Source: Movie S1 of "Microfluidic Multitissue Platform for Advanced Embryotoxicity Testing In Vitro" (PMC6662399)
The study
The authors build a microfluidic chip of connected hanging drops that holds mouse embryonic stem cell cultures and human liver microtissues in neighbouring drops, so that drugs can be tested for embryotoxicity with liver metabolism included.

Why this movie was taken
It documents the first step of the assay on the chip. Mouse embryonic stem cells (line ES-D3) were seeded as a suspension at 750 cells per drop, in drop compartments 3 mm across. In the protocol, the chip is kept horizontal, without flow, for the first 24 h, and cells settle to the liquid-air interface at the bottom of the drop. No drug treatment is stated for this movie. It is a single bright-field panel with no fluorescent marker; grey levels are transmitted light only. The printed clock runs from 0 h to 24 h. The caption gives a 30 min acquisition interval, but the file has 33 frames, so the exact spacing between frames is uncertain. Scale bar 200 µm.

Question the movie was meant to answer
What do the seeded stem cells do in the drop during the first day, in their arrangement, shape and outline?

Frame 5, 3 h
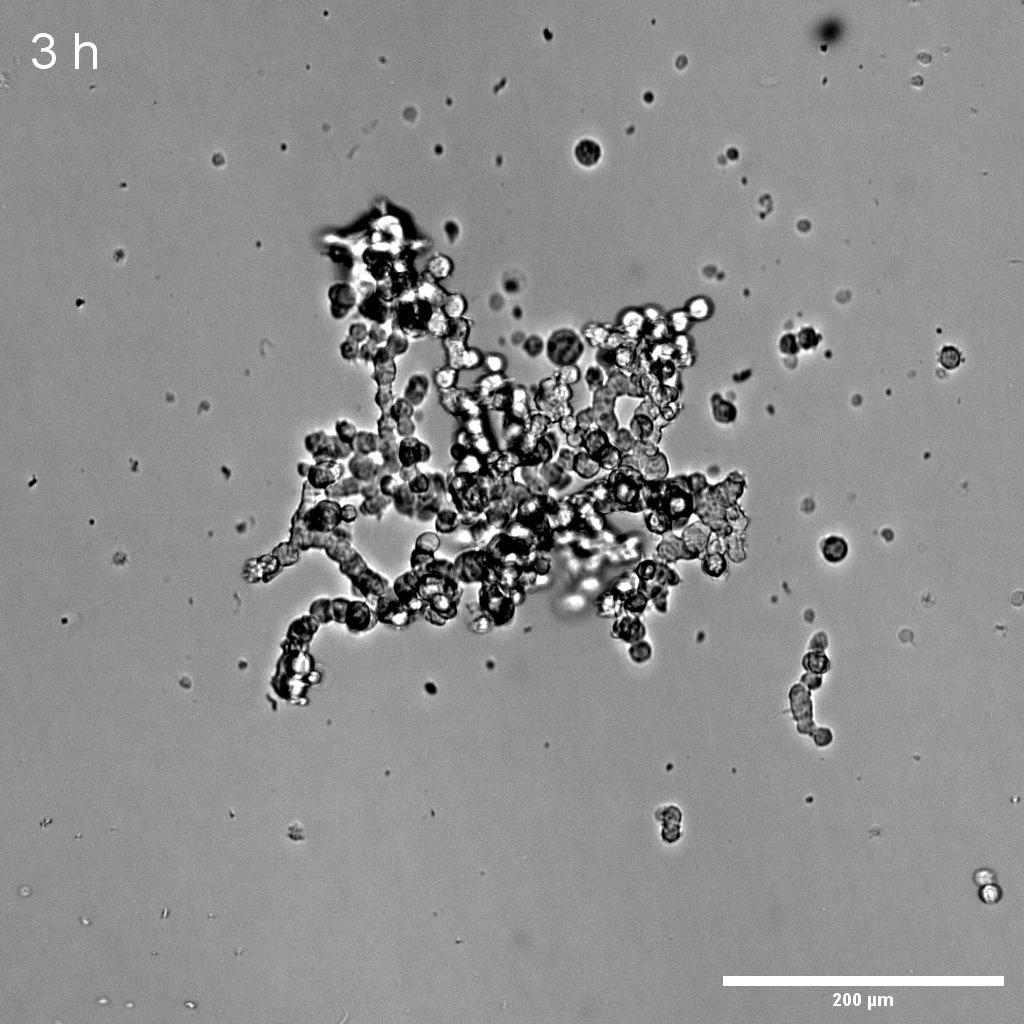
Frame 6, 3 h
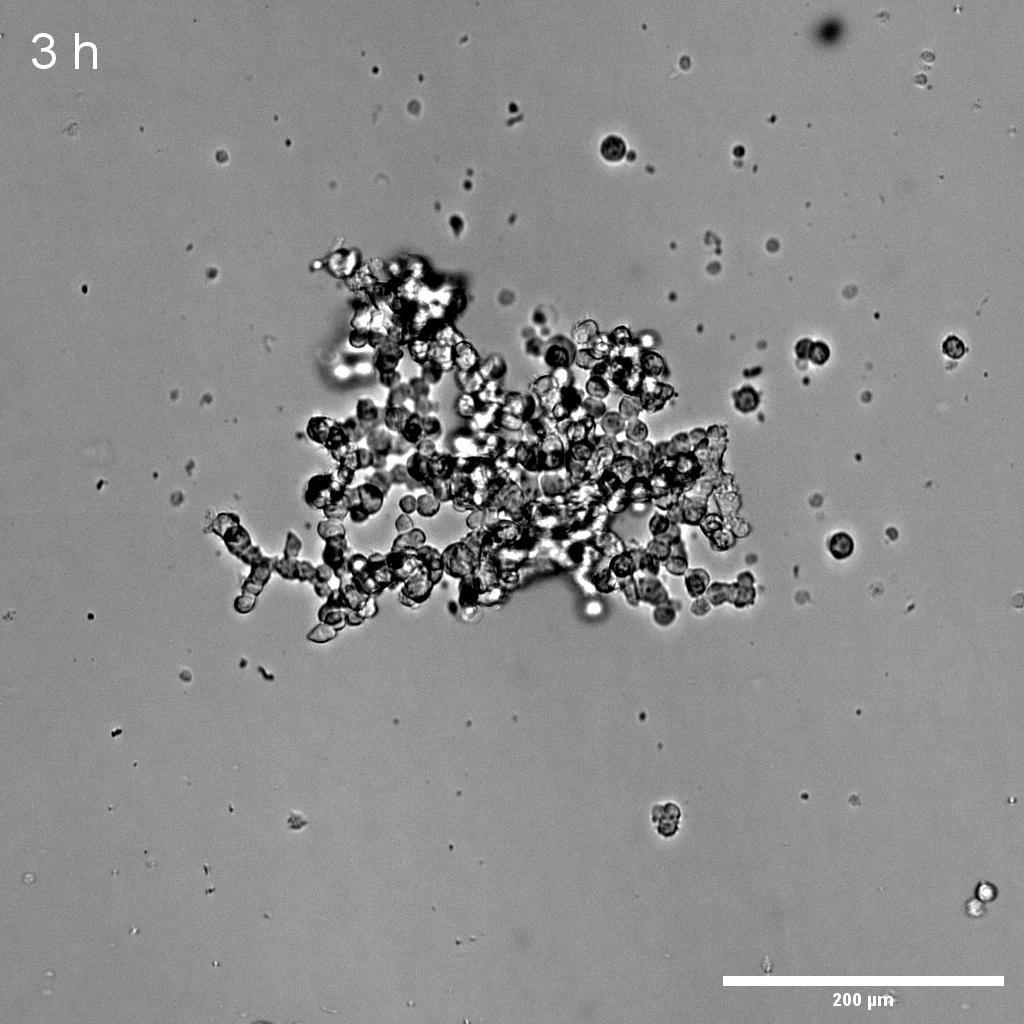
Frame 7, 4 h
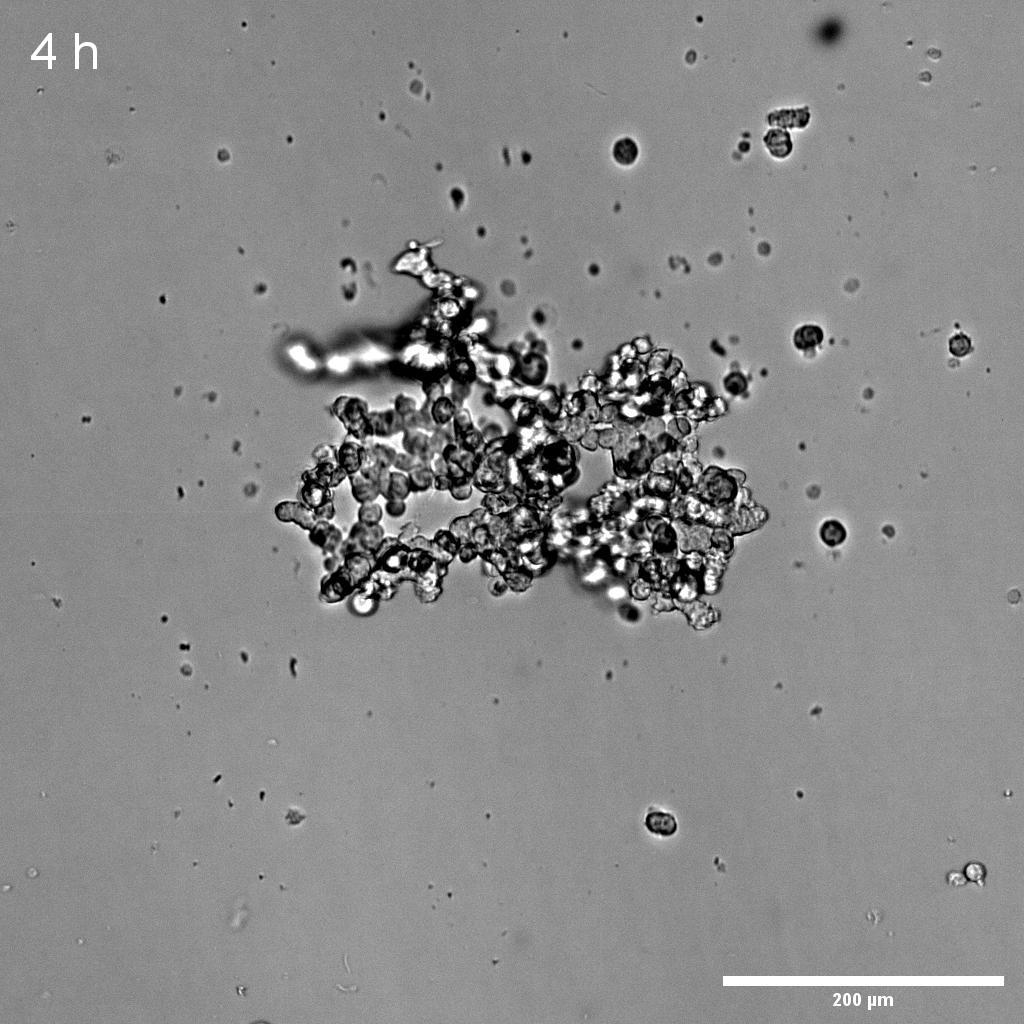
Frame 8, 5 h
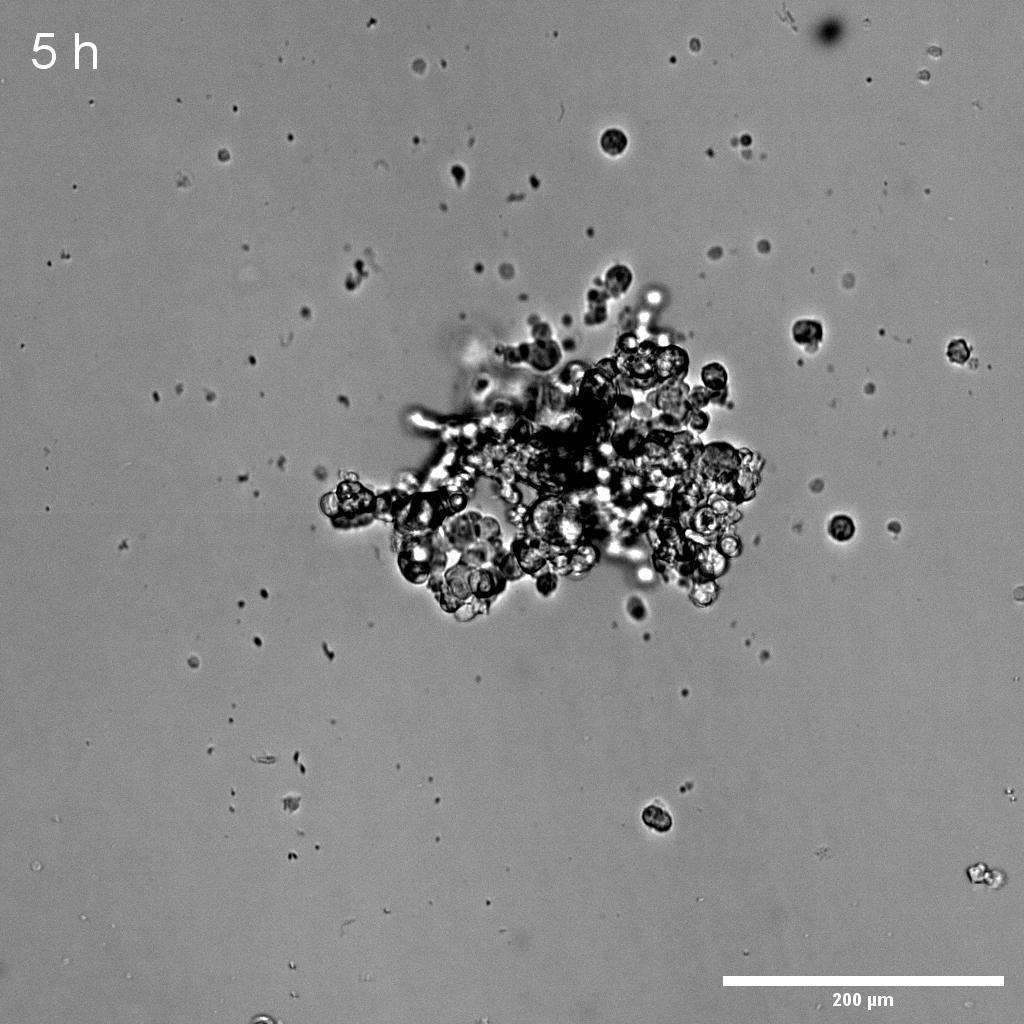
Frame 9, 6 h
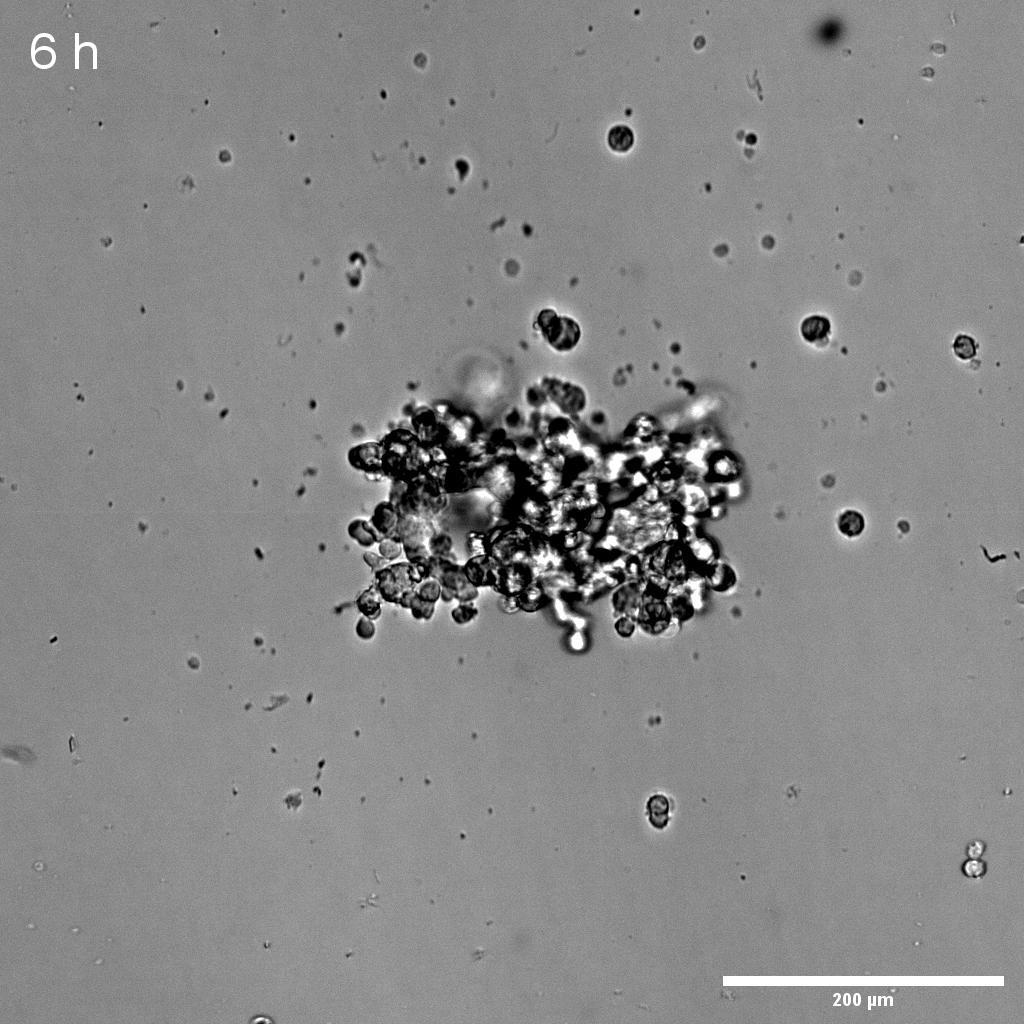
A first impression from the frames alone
Compaction of the aggregate and of one isolated pair falls in the same few hours, after hours of contact without compaction. In the frames, cells touch from 0 h, yet most stay round and separately outlined until about 6-7 h. Between frames 11 and 13 (7-9 h) many outlines in the core give way to smooth, finely textured domains. The isolated doublet loses its waist at about 9 h and looks like a single sphere from then on, despite having almost no neighbours. Known: adhesion proteins on the cell surface can be reduced by enzymatic dissociation and need time to recover, and actomyosin sets contact size. Inference: each cell may run its own timer (recovery of surface cadherin or cortical state) that permits compaction, so aggregate size or packing would not be the trigger. Against a strict timer, another pair appears to draw together at 3-4 h and smooth clumps appear locally from 4-5 h, so timing is at best loosely shared. This is one doublet in one projection.

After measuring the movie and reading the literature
Stem cell pairs round up at different times
In one hanging drop, one isolated pair of mouse stem cells slowly became a ball by about 9-10 hours, while the large clump was also smoothing, but the only other pair that could be followed was nearly round by 4.5 hours, so this movie does not support a shared clock.

The cause of compaction cannot be tested here: one drop, one projection, no label, no enzyme-free comparison. What can be tested is whether separate contacts in the drop compact together.

Mouse embryonic stem cells seeded in a hanging drop first touch as round cells, then flatten until the group is smooth. The first reader saw one isolated pair lose its waist about when the aggregate smoothed, and proposed a timer in each cell, such as recovery of adhesion protein after trypsin.

The pair does round up. Its short axis grows from about 14 to 19-20 µm and its aspect ratio falls from about 1.7 to near 1.05. It ends too wide in both axes to be one cell seen end-on; fusion is not excluded. The change is a wobbling ramp from about 4 to 10 h, though its steepest part, 7.5-9.75 h, does agree with the first reader. The aggregate shrinks smoothly from 97,000 to 28,000 µm2 over 12 h. A drop in holes and outline length near 8 h also agrees with the first reader; fine texture shows no step, and loss of outlines is seen only by eye.

Of four isolated pairs, two could be followed through waist loss, and they disagree. Pair B appears at 3.0 h with aspect ratio 2.04 and is at 1.19 by 4.5 h, though its outline stays blocky and its width there depends on threshold. It probably arose by division, since one earlier body has roughly the volume of both; a chance meeting is possible. One small fragment holds a smooth two-cell sausage at 2.25 h, and one lobe of the aggregate has smooth patches at 3-4.5 h. A third pair looks like one body at 7.5-9 h but later shows two again, out of focus; a fourth leaves early. So a shared release at 7-9 h is not supported in this drop, on a count of two pairs; contact-by-contact timing fits better.

The paper reports that cells settle and form spherical bodies, with trypsin passage. Figure 3 shows 0 and 24 h stills and Figure 5 diameters at days 3 and 5; supplement text adds no first-day kinetics. The other movie opened starts from a finished body. The nearest work measured contact angles of stem cell pairs fixed after one hour; phased spheroid compaction and E-cadherin-dependent stem cell aggregation are also published.

I conclude that this is ordinary compaction with uneven timing. What remains is a lead from one probable division: sisters born in the drop may flatten sooner than cells parted by trypsin.

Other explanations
1. Shared per-cell timer releasing compaction at about 7-9 h: about 12%. For: trypsin passage; A's steepest change, the aggregate's drop in holes and, ambiguously, pair C fall in that window. Against: B by 4.5 h (1 of 2 followed pairs), one fragment and one lobe earlier. Decisive tests (enzyme-free dissociation, delayed contact, many labelled pairs) cannot be run here. A different recovery time in each cell is not excluded, but gives no shared fall.

2. Doublet A only turned end-on: about 3%. For: swing 1.20 to 1.66. Against: width 19-20 µm in both axes, above one 14-15 µm cell, and persistent.

3. Doublet A is fusion, failed division or engulfment: about 8%. For: no clear internal boundary late. Against: flat contacts are often invisible in bright field. Not excluded.

4. One partner of A was lost and the other grew: about 2%. Against: gradual change with no drop in area; the pale blob is present beside both cells early.

For pair B alone: chance meeting rather than division, about 30%; B turned end-on at 4.5 h, about 10% (minor axis 17.2-19.2 µm against 15 µm for one cell, and stable afterwards).

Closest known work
Nearest opened: PMC9481465 (passages): contact angles of ES, TS and XEN doublets fixed after 1 h at 37 C, with adhesion force and cortical stiffness. Same: stem cell pairs as a readout of adhesion and tension. Differs: fixed, one time, no time course. The passages I read give no angle value for ES pairs, so it does not show that such pairs are fully compacted at 1 h.

PMC6361217 (opened, passages): spheroid formation in aggregation, compaction and growth phases; E-cadherin, actin and microtubules drive the first two; phase change at 12-29.5 h by cell line. Same: delay before compaction. Differs: mammary and tumour lines, no pairs.

PMC3925315 (opened, passages): trypsin/EDTA-dissociated mouse ES cells in a 3 h aggregation assay, slowed without E-cadherin. Differs: particle counts, no shape.

PMC7788919 (opened, passages): ES aggregate compaction and E-cadherin at 48 h. PMC6272923 (opened, passages): hanging-drop chip, no kinetics found. PMC2944850: listing only.

Left as new: only a time course of two isolated pairs beside an aggregate in one drop.

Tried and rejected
End-on turning of A: rejected by final width. Fine-texture statistic of the core: shows no step although smoothing is visible, so it is insensitive and its null does not count. Waist-profile ratio: mask closing fills the waist (0.95 for a clear doublet at 0 h), not used. Aggregate circularity and solidity: masks take in debris and rim cells and stay low even for the late round body, not used. Pairs C and D as extra tests: C defocused at the edge, D leaves early. The round object in the top field is only a size reference, since it could itself be a pair rounded before frame 1.

